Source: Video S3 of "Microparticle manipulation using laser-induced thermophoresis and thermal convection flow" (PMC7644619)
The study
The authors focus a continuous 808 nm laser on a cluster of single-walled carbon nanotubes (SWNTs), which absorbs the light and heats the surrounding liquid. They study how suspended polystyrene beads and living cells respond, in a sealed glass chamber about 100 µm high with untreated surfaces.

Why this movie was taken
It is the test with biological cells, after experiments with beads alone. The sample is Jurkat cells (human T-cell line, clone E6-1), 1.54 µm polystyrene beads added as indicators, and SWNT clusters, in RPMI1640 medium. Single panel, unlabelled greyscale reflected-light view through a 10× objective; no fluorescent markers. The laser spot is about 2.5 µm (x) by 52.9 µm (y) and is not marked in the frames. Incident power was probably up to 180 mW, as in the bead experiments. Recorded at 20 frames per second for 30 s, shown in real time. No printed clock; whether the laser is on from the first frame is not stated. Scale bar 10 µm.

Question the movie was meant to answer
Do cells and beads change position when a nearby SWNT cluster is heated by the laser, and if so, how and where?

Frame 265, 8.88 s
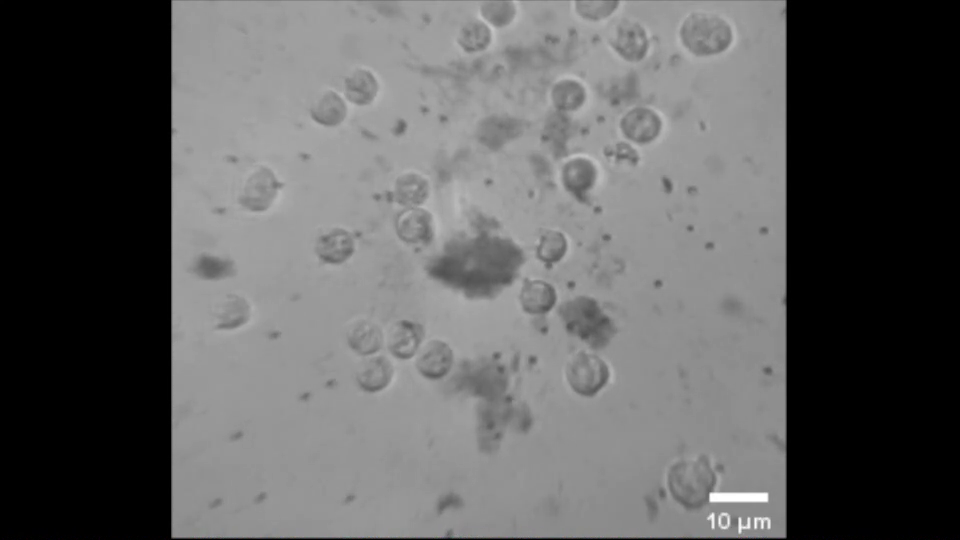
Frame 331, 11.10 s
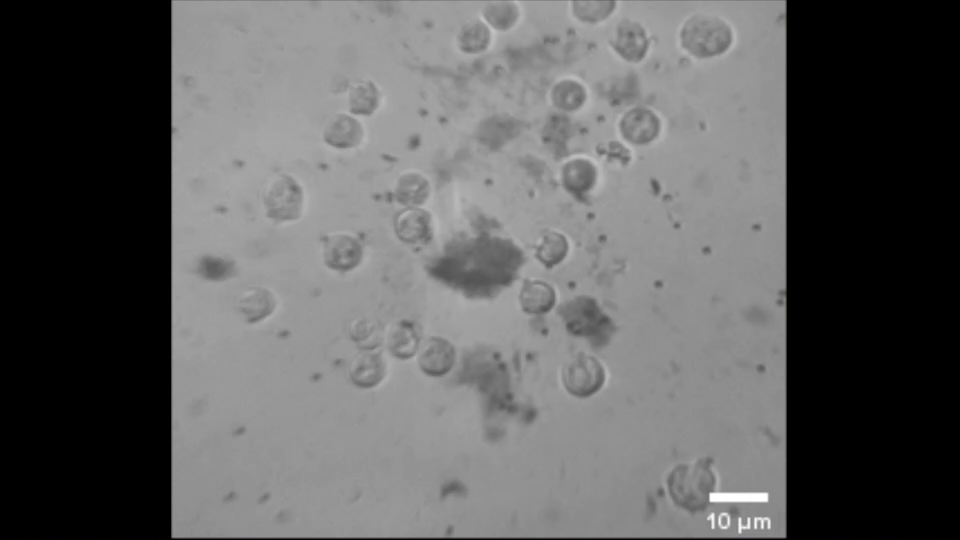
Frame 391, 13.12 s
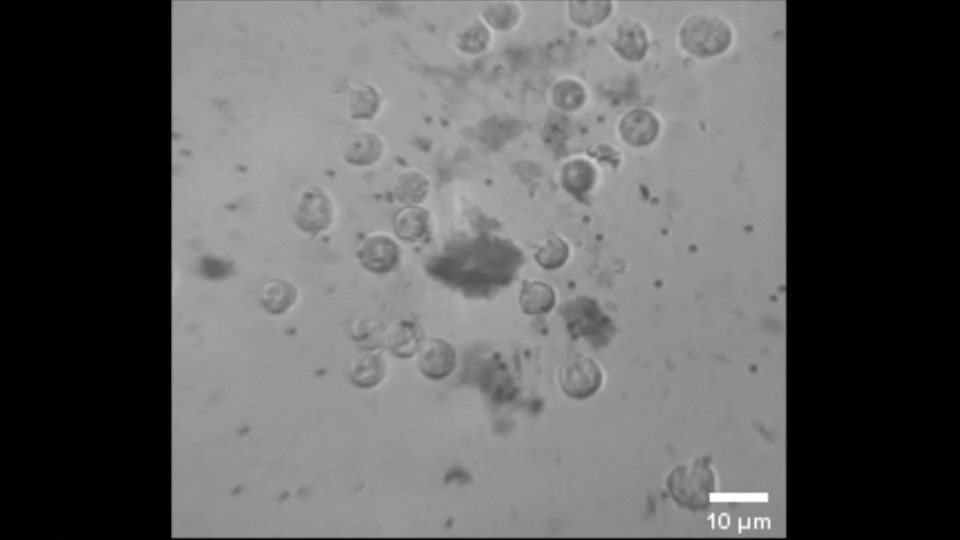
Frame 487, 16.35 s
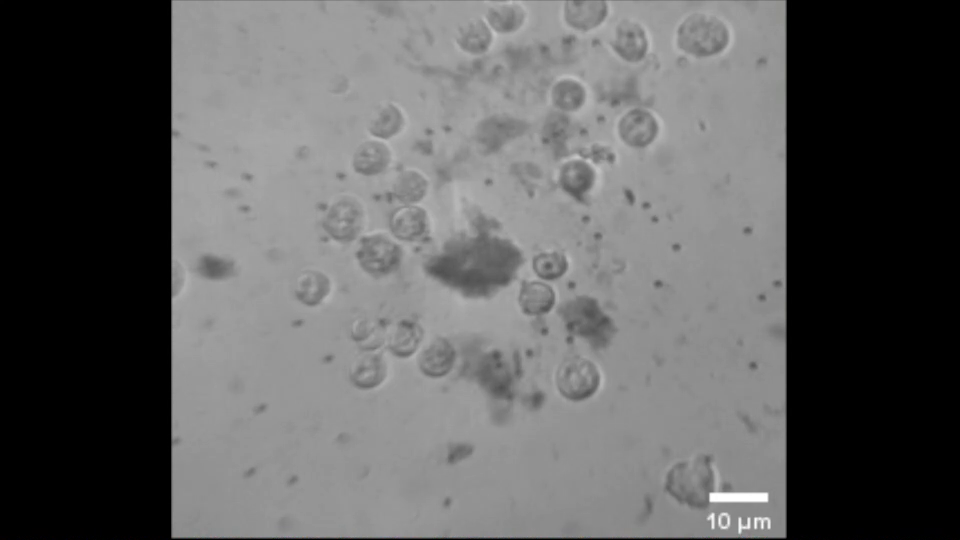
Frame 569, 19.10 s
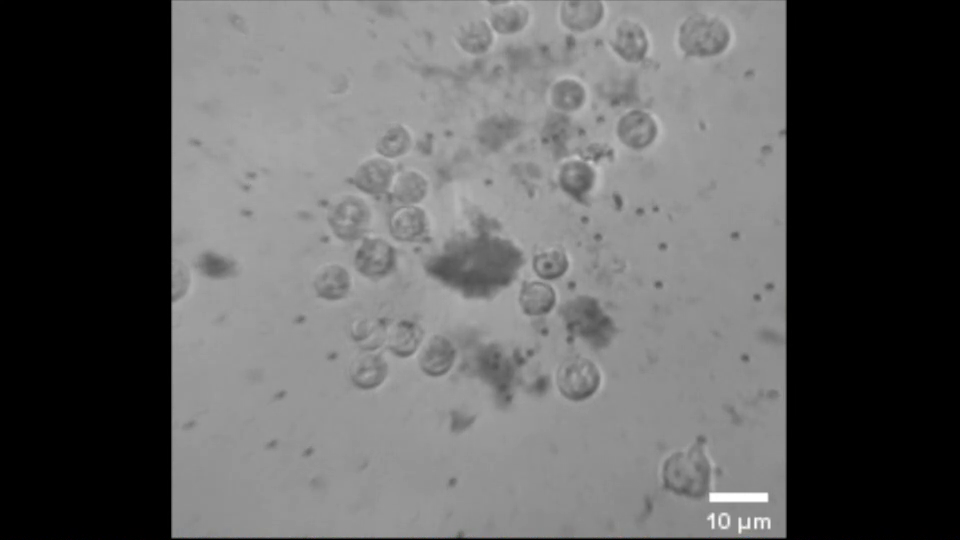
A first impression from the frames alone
A stalled nanotube clump restarts only after a cell comes up behind it, and the two then keep a constant spacing. Frames: the clump drifts in until about 9 s, then stays almost still for roughly 12 s while cells and beads elsewhere keep coming. A cell appears behind it at the edge by 15-19 s. From about 22 s both move inward together, with nearly constant centre spacing (about 7 µm, close to touching) and rising speed to just over 1 µm/s. The earlier notes read the matched drift as shared flow, but shared flow does not explain the long pause or the timing of the restart. Inference: the cell, with its large drag area, may push a weakly stuck clump free and act as a passive bulldozer. The clump's blur leaves open that they are at different heights.

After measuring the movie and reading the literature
Drifting cell seems to free a stuck clump
In one event, a nanotube clump that had stopped for about 12 seconds turned about its front tip and moved on after a drifting T cell reached its tail, which fits the cell pushing it loose but was seen only once.

This is one event: one clump, one cell, one release. No other movie of the paper contains cells, height cannot be measured, and I did not run a control cell passing the same place without a clump. The sequence is seen; the cause is inferred.

Flow set up by the laser-heated nanotube cluster carries beads, cells and nanotube debris inward. A small clump on the left flank was carried in, then stopped at about 8 s and moved only about 0.1 µm/s or less at 12-16 s. The flow did not stop: left-side free beads kept medians of 1.3-1.8 µm/s in all six windows from 8 to 24 s, although individual beads varied widely and 2 of 8 were nearly still at 17-20 s. The clump was probably held.

A Jurkat cell entered at about 13 s at 0.8 µm/s. In projection it reached the clump's thin tail at about 15 s and slowed to 0.2-0.4 µm/s for five seconds. The clump, which had turned by 2° or less in each of the two windows between 10.1 and 16.8 s, then turned 31° by 23.5 s. In 6 of 6 registration windows in that interval the fixed point was its leading tip; an earlier, poorer fit lies about 5 px away. Cell and clump sped up together. Near 24 s turning gave way to sliding, and the cell then followed close behind.

The first reader's observation holds, except that spacing shrinks from 9.5 to 7.1 µm before becoming constant. A cell levering the clump off its hold explains the sequence best, at about 0.75. Several measurements count against certainty. In bead-only Video S2 a clump that looks tip-held swings by a similar angle with no cell, so rotation alone proves nothing, though it was not seen to leave. Release lags the meeting by about 9 s. A 0.6-1 µm gap remains in the masks. After release the clump outran the cell for about two seconds, so continuous bulldozing is unlikely to be the whole story. Spontaneous failure of the hold is the main rival, at about 0.15.

The paper mentions immobilised beads but not this event; Fig. 1, the figure that shows the experiment, gives only end frames, and the supplement adds none. Related opened papers describe herding by flow or softening of deposits by bacteria, not a cell freeing a clump. Dislodging by collision is ordinary mechanics, so this is a clear but minor new case.

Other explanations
(1) Flow paused and restarted for everything: not supported, most nearby beads kept moving, though a few were slow; about 0.03.
(2) The hold failed by itself in steady flow, with the cell present by coincidence: the main rival. For: S2's clump swings without a cell; one event; 9 s lag. Against: little rotation in 10.1-16.8 s, and the cell's slowing on arrival; S2's clump was not seen to leave. About 0.15.
(3) Clump and cell at different heights, no interaction: height unmeasured and the clump is blurred. Against: no overlap and reciprocal speed changes. About 0.07.
(4) Lubrication or altered local flow without touching: not separable from contact; counted within the push.
(5) Active T-cell crawling or grabbing: not tested; not needed, since beads move as fast in the same direction.
(6) The cell slowed for its own reason (floor friction): not excluded without a control cell; then the meeting would be coincidental, included in (2).
(7) Splice or drift artefact: no large jump in frame differences and settled cells keep their positions.

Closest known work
Nearest opened: the source, PMC7644619, same movie, reports immobilised beads but not a cell freeing a clump. PMC5113121 (passages opened): convection plus thermophoresis traps beads and live cells; pushing is by flow. PMC5662569 (passages opened): laser-driven convection herds beads; pushing is by flow. PMC4980593 (passages opened): bacteria mixed with particles weaken deposits and delay clogging; a slippery-interface effect, not one cell levering a clump. PMC8901786 and PMC10447564: listing only. What is left as new is one recorded instance of a passive cell meeting, turning and apparently freeing a tip-held clump in a heat-driven trap. That moving bodies can dislodge weakly held ones is general knowledge; searches found no paper on this case but cover only open titles and abstracts.

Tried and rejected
Whole-field tracker returned nothing; replaced by a left-half tracker. A check's outer-bin medians seemed to fall at 9-21 s, but those bins included the stalled clump and the cell; without them the medians held until 24 s. Circle fit to the cell before 14.9 s invalid; front position used. Pivot fits with negligible rotation not used; fits after 23.5 s give shifting centres because the clump is translating. The slowing at x about 185 lies some 12 px inside the frame edge, so is unlikely to be an edge effect, but the earlier 0.8 µm/s rests on 2 s of entry. Not run: control-cell speed, height, survey of all stalled objects met by cells, registration of the S2 clump (its blob area changes, so its fixed tip is judged by eye).

